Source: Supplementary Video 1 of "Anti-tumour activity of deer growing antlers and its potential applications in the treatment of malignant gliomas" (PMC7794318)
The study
The authors grow human glioblastoma cells and non-cancerous human cells in culture, treat them with a water extract of growing red deer antler tips, and measure proliferation, colony formation, migration, cell cycle and cell death.

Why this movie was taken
It is one of six scratch-assay videos. T98G (glioblastoma) or HACAT (keratinocyte) cells were grown to one day past confluence, scratched with a pipette tip, washed, and kept in low-serum medium alone (control), with antler extract (1 mg/mL), or with epidermal growth factor (EGF, 10 ng/mL). The file does not say which cell line or treatment is shown; the elongated cells suggest T98G, but this is unsure. Single panel, transmitted light (633 nm laser), 10x objective, no fluorescent marker. The methods give one image every 30 min for 15 h from just after scratching, and 2.07 µm per pixel (field about 1.06 mm wide). No clock or scale bar is printed.

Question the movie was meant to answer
How does the cell-free gap change over time, and at what rate do the cell sheets at its two edges move?

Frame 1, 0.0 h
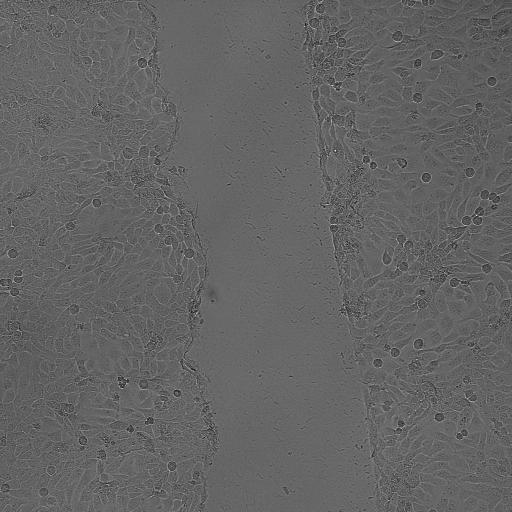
A confluent sheet of human cells has just lost a strip to a pipette tip, leaving two living margins facing bare substrate. Each cell normally grips the dish through integrin adhesions and is held in check by neighbours on all sides. Removing those neighbours gives the margin cells a free edge; in other scratched cultures, Rac- and Arp2/3-driven actin then pushes out lamellipodia, myosin pulls the cell body after them, and followers move up as space opens. Low serum limits growth-factor drive and division, so closure should report mostly migration, which EGF would speed through its receptor; which treatment these cells received is not stated. Glioma cells tend to move as loosely linked individuals, keratinocytes as a cohesive sheet, so how the front advances may hint at the cell line.

At this moment the cells have not begun to respond. The gap is about 265–355 µm wide and holds only fine debris, perhaps remnants of torn cells or matrix. Its margins are abrupt, with crumpled, dark material where cells were probably crushed or folded back, and no broad lamellipodia are evident. Behind them, spindle-shaped and polygonal cells remain packed; scattered round cells on the sheet could be mitotic, dying or loosely attached.

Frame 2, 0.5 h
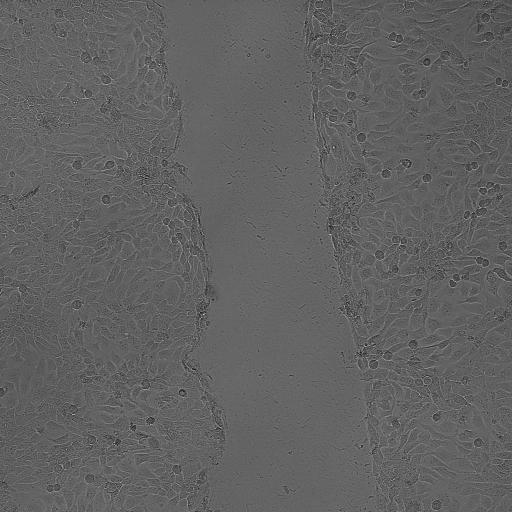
The sheet has begun to respond, probably by relaxing and respreading its damaged edge rather than by sustained crawling. The left margin has moved about 5–20 µm into the gap, most at its upper end and in the lower bulge, while the right margin has barely shifted. Debris on the bare substrate stays in place, so this is real cell movement rather than stage drift. The faster stretches would equal up to about 40 µm/h, which suggests that folded or compressed cells are unfolding and regripping the dish, although early actin-driven protrusion could contribute.

Just behind the left bulge, several rounded cells have given way to elongated ones lying along the edge, consistent with cells re-forming integrin adhesions and spreading under tension. No broad lamellipodia are resolved. Many round cells across the sheet have changed position or are no longer visible. Behind the right margin at least one round cell appears to have become a touching pair, so some of these cells are probably in mitosis; others may be loosely attached.

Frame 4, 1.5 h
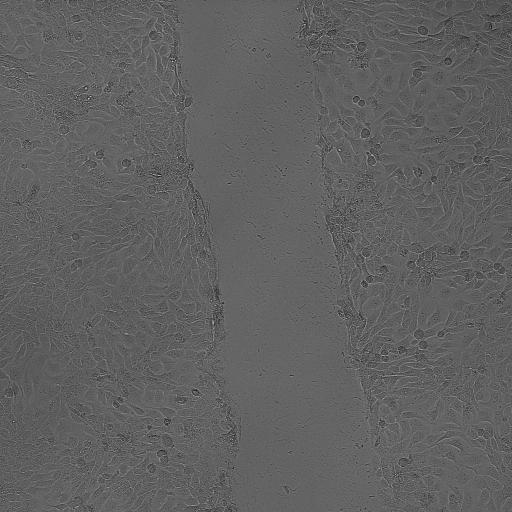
The left sheet keeps advancing as a connected layer, while the right margin remains almost stalled. Over this hour most of the left edge moves about 12–40 µm, and its lower notch fills by roughly 60 µm, mostly in the first half hour. The gap narrows to about 240–300 µm. Cells 100–300 µm behind the left edge flow toward the gap at about 20–35 µm/h, as fast as the edge itself, while debris in the gap stays fixed. This weakens my earlier emphasis on edge relaxation alone; the crowded layer is probably expanding as a whole, with margin traction possibly contributing.

Cells are also dividing despite low serum: behind the right margin two single round cells become touching pairs by 1.0 and 1.5 h, and another does so in the lower left sheet. So few divisions this early would add little to closure.

Cells behind the middle bulge have stretched along the margin, and the edge has straightened. In other epithelia, concave edges move by purse-string-like tension and convex ones by lamellipodial crawling (PMC12527913), which may apply to the filling notch. Such cohesion would suit keratinocytes, but does not settle the cell line.

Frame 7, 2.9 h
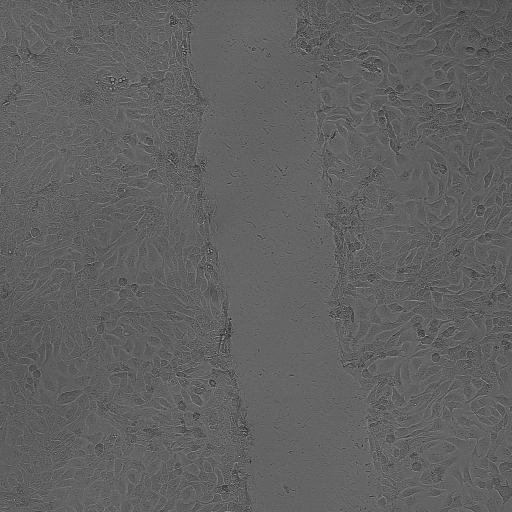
The left sheet still advances as one layer, and parts of the right margin have now joined it. The left margin moves about 15–40 µm over 1.4 h along most of its length, roughly 10–27 µm/h, but its middle stretch gains less than 10 µm and is starting to lag. On the right, a few stretches, most clearly two corners in the lower half, gain about 10–35 µm, while the middle barely moves. The gap is now roughly 215–280 µm wide.

Granular clusters 60–200 µm behind the upper left margin travel about 40–60 µm gapward, as far as or farther than the edge beside them. Texture across the left sheet moves at a similar 30 µm/h, so attached cells flow with them; the rear keeps pace, supporting whole-layer flow with crowding pressure probably contributing.

On the right, many rounded cells are gone and spread, outlined cells are more evident. Divisions seen earlier behind this margin make post-mitotic flattening a likely part of this, with detachment and reattachment also possible. No broad lamellipodia are resolved, and few cells break away, so junctions probably keep both fronts cohesive.

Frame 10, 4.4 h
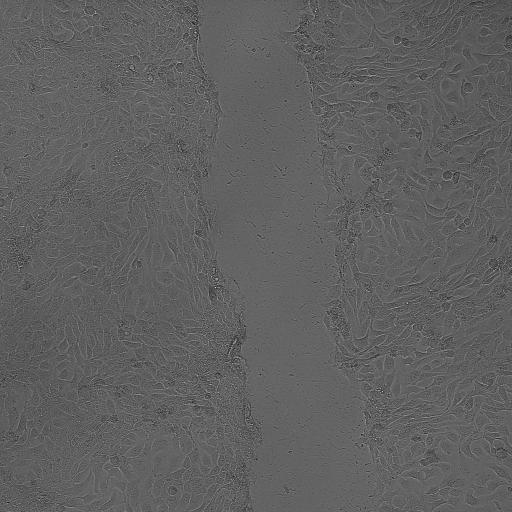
Parts of both margins are now closing the gap, but the right layer behind its margin is flowing the wrong way. In 1.5 h the left front gains about 20–30 µm in its upper part and lower bulge, while the stretch between them gains 10 µm or less. The right front adds about 10–25 µm above and below its stalled middle, leaving a gap of about 165–265 µm. Cells behind the stalled right middle and deeper in that sheet drift away from the gap at roughly 15–25 µm/h, whereas the left interior moves toward it at about 20–30 µm/h and gap debris stays still. The right cells behind the margin are therefore probably being pulled or spreading rearward while the edge stays anchored.

Just above the lower bulge, a thin, arched veil appears ahead of the left edge from about 3.4 h and persists, probably the first resolvable lamellipodium. Behind the upper right front, cells have elongated toward the gap, as followers do when polarised or pulled by leaders, although rearward pull could stretch them too. In the lagging left stretch, cells instead lie along the margin. This stretch is becoming concave while bulges advance, so any edge tension here is not strong enough to fill the hollow.

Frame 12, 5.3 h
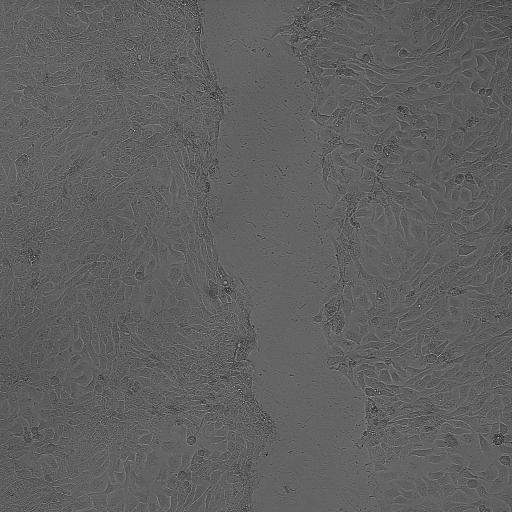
The fronts now advance through a few local leader regions rather than evenly, and the right layer flows backward behind them. The lowest left bulge gains about 25–35 µm in 0.9 h, roughly 30 µm/h, while most of the left edge gains under 20 µm and its concave middle stays nearly put. On the right, a spiky tip near the top extends about 25 µm by 4.8 h and then holds, and two lower points gain similar distances. The gap now spans about 130–265 µm. Such points are probably actin-rich protrusions anchored by new adhesions. The left veil and the granular cells behind it move forward together, as expected if a lamellipodium is followed by its cell body.

Behind the stalled right middle, the cell layer and a bright granule in it shift about 25 µm away from the gap, while a patch deep in the left sheet moves 20 µm toward it. With gap debris fixed, this is rearward flow of the right layer, probably offsetting margin crawling; whether it is pulled from behind or contracting is not shown.

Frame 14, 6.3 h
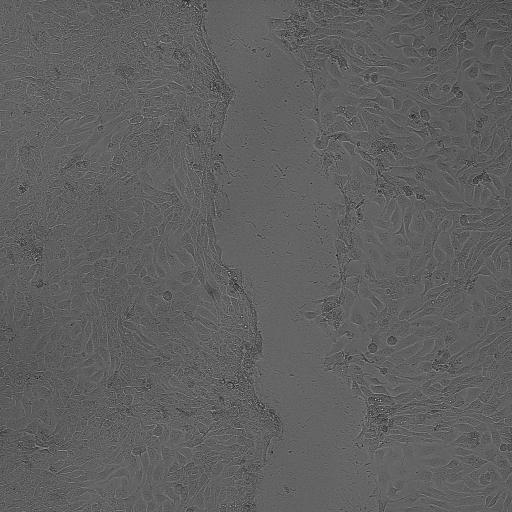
The fronts keep advancing through local protrusions, and the lagging left stretch is now joining in. A thin veil reaches about 25 µm beyond that concave edge while the denser margin behind it barely moves, as expected if lamellipodia extend before cell bodies follow. Above and below it, the left sheet gains about 10–20 µm.

On the right, a flat tip beside a granular cluster in the lower half reaches about 25–30 µm further, probably anchoring on new adhesions, and leaves a local gap of only about 90 µm. The right middle stays stalled, so widths up to about 250 µm remain. Behind it, the same bright granule travels about another 30 µm away from the gap, so rearward flow of the layer continues at some 25 µm/h while the margin stays in place. The cells between must be stretching or spreading.

Cells continue to round and divide. Behind the upper right margin a round cell at 5.8 h is a touching pair by 6.3 h, and two cells newly round up behind the lower right margin, probably entering mitosis. In the lower left sheet, a round cell gives way to two smaller touching ones, then neither is distinguishable, consistent with division and respreading.

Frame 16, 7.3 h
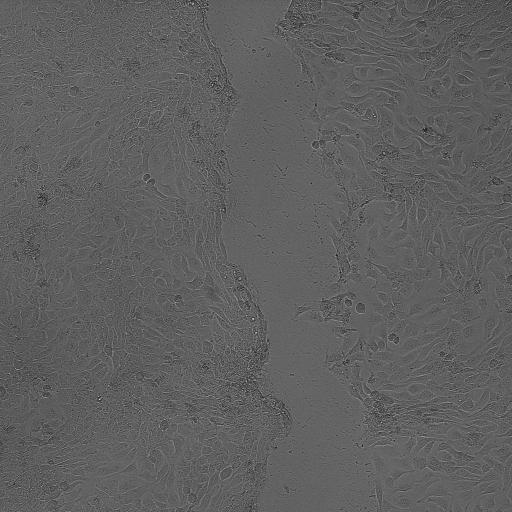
The left sheet carries most of the closure, while the right sheet mainly holds its position at the margin. Along the formerly lagging concave stretch, the dense margin moves about 15–25 µm to where the thin veil lay, as expected if cell bodies follow anchored lamellipodia. Elsewhere the left front gains roughly 10–20 µm. On the right, the upper tip retracts about 15 µm by 6.8 h, probably through lost adhesion. The lower flat tip holds and sharpens, leaving about 65 µm there, but the widest gaps are still 230–240 µm.

Cells keep dividing despite low serum. Behind the lower right margin, one of the two newly rounded cells becomes a touching pair by 6.8 h, and its neighbour does so by 7.3 h. The right interior still drifts away from the gap: the bright granule moves about another 20 µm in that direction, and surrounding cells move with it. The stalled right margin therefore reflects a layer whose interior is moving rearward, not one in which nothing moves, and division behind the edge has not pushed it forward.

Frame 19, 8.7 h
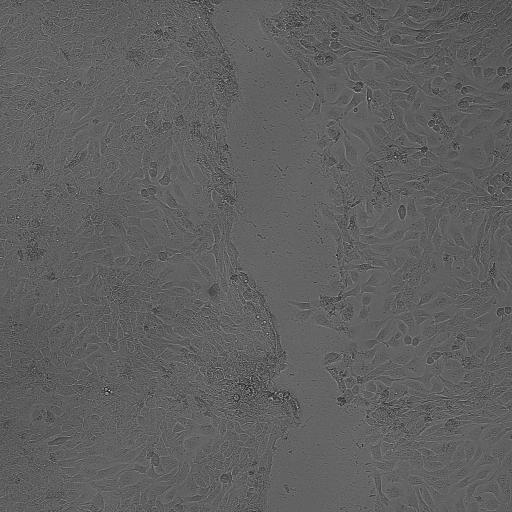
Both fronts are now advancing at selected places, and the right margin is contributing again. The left sheet gains most along its broad lower bulge, about 20–40 µm in 1.4 h, and roughly 15–20 µm in the formerly concave stretch; its upper margin barely moves. Well behind this edge, the left layer has slowed to about 5–15 µm/h from some 30 µm/h in the first hours, so the push or slack that carried the whole sheet seems to be running out. The right interior also slows, but still drifts away from the gap at about 10–17 µm/h.

On the right, the upper tip that had retracted re-extends about 30 µm, so its adhesion loss was temporary. Margin cells in the lower half also move about 25–35 µm into the gap. The flat tip between them mostly holds while its spindle-shaped cell thins its link to the granular cluster, suggesting a loosely connected leader. The left bulge's advance therefore closes most of the gap there, leaving about 30–40 µm, but elsewhere widths still reach about 220 µm.

Division continues. Near the right margin, at least three single round cells become touching pairs, and earlier round cells flatten and elongate. Because the right middle still stalls, added cells alone evidently do not drive its edge forward.

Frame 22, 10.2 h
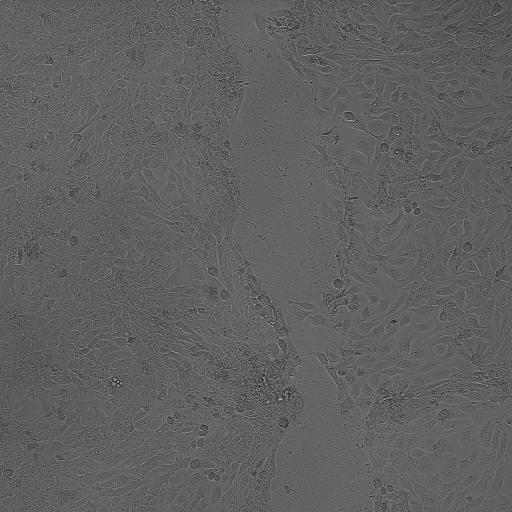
The margin cells are dividing and migrating at the same front, and the narrowest part of the gap is closing from both sides. On the right, an edge cell below the flat tip rounds up by 9.2 h, becomes a touching pair by 9.7 h, and is replaced by elongated cells reaching about 20 µm into the gap by 10.2 h. This looks like mitosis followed by rapid respreading, with new adhesions probably turning the daughters toward open substrate. Division can therefore occur within the moving edge without halting its advance.

Opposite, the left bulge gains about 20–30 µm, its notch also fills, and the local gap drops from about 80 to 40 µm. The flat tip holds, shortening briefly before extending again. A dark clump beside the dividing cell disappears, probably a detached dead or loose cell.

Elsewhere closure is slow. Most of the upper left edge gains only about 5–15 µm, the right middle still stalls, and widths of up to about 215 µm remain.

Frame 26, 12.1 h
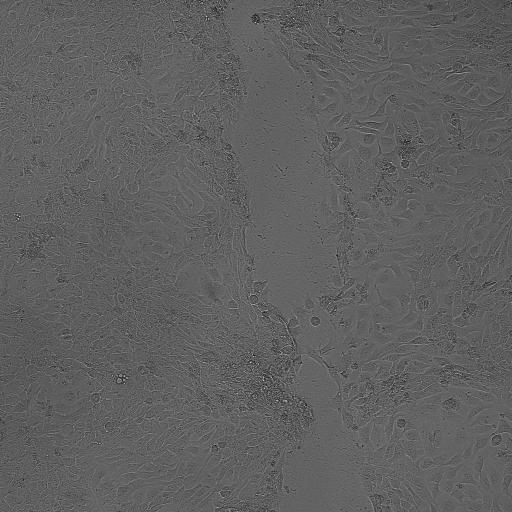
The two sheets now appear to meet, at one narrow bridge. The right-hand leader below the former flat tip keeps elongating toward the left bulge while a spike extends from that bulge. The space between them holds near 35 µm until 10.6 h, shrinks to about 20 µm by 11.1 h and is barely resolvable at 12.1 h. Whether junctions form is unseen. Below the bridge, right-hand margin cells stretch into a concave arc, as if anchored at both ends under tension.

Just above it, the flat tip loses its spindle shape, and a spread cell there gives way by 12.1 h to one round cell, probably entering mitosis on recently occupied substrate. At the top right, the leader tip gives way by 10.6 h to a dark round cell that persists for 1.5 h, longer than the earlier divisions, so arrest or death is possible.

The left middle gains about 20–30 µm and the lower bulge about 20 µm, but the right middle stays stalled, leaving widths up to roughly 200 µm.

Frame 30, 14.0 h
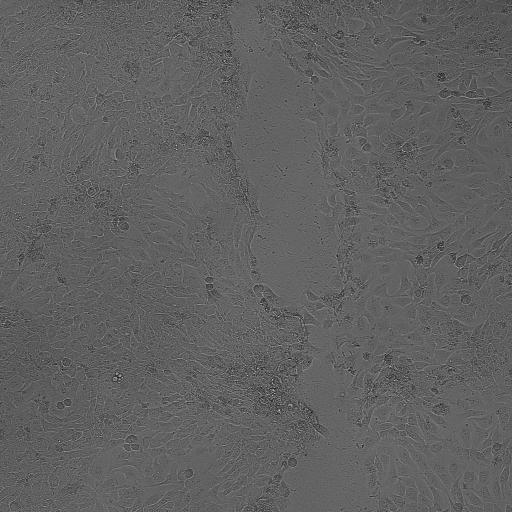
The first contact between the sheets does not hold, but a second one seems to be forming just above it. The right-hand leader thins to fine strands by 13.1–13.5 h and is gone by 14.0 h, and the concave margin it supported pulls back about 35–45 µm. This suggests its tension exceeded the strength of its adhesions, so my earlier meeting point was only temporary.

The round cell above the bridge does divide: it is a touching pair by 12.6 h and respreads by 13.5 h, where a spike from the left bulge now reaches toward the new cells. Division may thus help fill this narrow point, though junctions remain unseen.

The lower left bulge sends out a pointed tip, gaining about 25 µm, and the left middle gains about 15–20 µm. The right middle stays stalled, leaving widths up to about 185 µm. Several new round pairs behind the left front suggest continuing division. The dark round cell at the upper right persists to 13.5 h without visibly dividing, then is no longer recognisable; detachment or late respreading are both possible.

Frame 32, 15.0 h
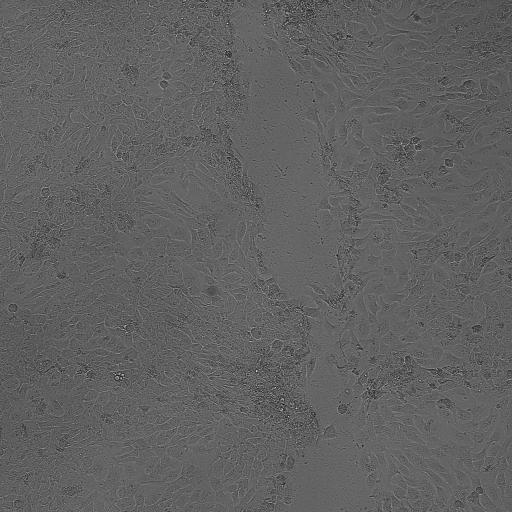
The sheets stay nearly bridged at one point but have not fused by the last frame. The left spike shortens and turns at 14.5 h, then points across again by 15.0 h, with little or no resolvable space before the right-hand cells; this suggests protrusions still probing, and junctions remain unseen. Below it, the lower left leader becomes a triangular cell almost separate from its margin, probably as traction outpulls its junctions. A round cell appears in the gap by 14.5 h and shifts about 25 µm, so it is weakly attached or loose; its origin is unclear.

The left middle gains about 15–20 µm while the right middle stays stalled, and both layers behind the margins are almost still, so only edge cells now do the closing. At least two round cells behind the right margin become pairs, so division continues in low serum.

Widths still reach about 170 µm. Over 15 h the widest span has roughly halved, closing near 10–12 µm/h, mostly through the left sheet, as migration with division behind it. The fronts stayed cohesive, like the sheets in two other movies of this set and unlike the loosely linked spindle cells in the remaining three, so keratinocytes are more likely than glioma cells. The treatment cannot be inferred.

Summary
Removing a strip of the confluent layer gave cells on both sides a free edge, but only the left layer responded as a sheet moving into the gap. From 0 to about 6 h cells up to 300 µm behind the left edge flowed gapward at 20–35 µm/h, as fast as the edge, so the layer moved as a connected whole, driven by respreading, release of crowding and margin traction in unknown shares. From about 3 to 8 h the right interior instead flowed away from the gap, at about 15–25 µm/h, while its middle margin stalled. From about 3.4 h a thin veil, probably a lamellipodium, appeared at the left edge, and advance concentrated in local leaders, with cell bodies filling in behind at 6.3–7.3 h. The right sheet contributed mainly through tips that extended, retracted and re-extended. By about 9 h flow behind both margins had largely died away. Rounded cells became pairs from the first hour to the last, so division accompanied migration despite low serum. A narrow bridge formed near 12.1 h, broke by 14.0 h, and a second near-contact remained at 15.0 h. In other epithelia Rac, Arp2/3 and myosin drive such movement; no molecule was visible here.

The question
The movie answers this well for one unidentified condition. The mean gap was about 310 µm at 0.0 h, 250 at 2.9 h, 200 at 6.3 h, 145 at 10.2 h and 125 at 15.0 h. Closure therefore slowed from about 20 to 5 µm/h and averaged about 12 µm/h. The left edge averaged roughly 11 µm/h, slowing from about 20 to 7. The right averaged under 1 µm/h, although its top leader gained nearly 100 µm and its middle stalled or slipped slightly back. Final widths ran from nearly bridged to about 175 µm. Ragged, debris-covered margins limit each width to about ±15 µm. Cohesive fronts make keratinocytes the likelier cell line: two other movies of the set show similar sheets, and three show loosely linked spindle cells. Treatment cannot be told from one movie.

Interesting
First, the two layers moved in the same direction, so the right one went away from the wound. In the two similar movies both sheets flowed inward at about 20–45 µm/h and the gaps closed by the end. The rearward flow is clear, since gap debris stayed fixed; its cause is a guess. The right layer could be pulled by cells outside the field, or held at its margin by damaged cells or matrix while the rest spread. A wider field, traction mapping and staining for dead cells and matrix would separate these.

Second, an edge cell below the right flat tip rounded, paired and respread into the gap between 9.2 and 10.2 h. Division may help renew the front; I am fairly confident of the division, less of its benefit, since many divisions behind the right middle did not move its edge. Nuclear labelling, with and without a division blocker, would test this.

Third, the bridge at 12.1 h was lost by 14.0 h and its margin recoiled 35–45 µm. Tension may exceed adhesion when contact rests on one leader. The recoil is clear, the cause only probable. Imaging cadherin and paxillin, with laser cuts or mild myosin inhibition, would test it.

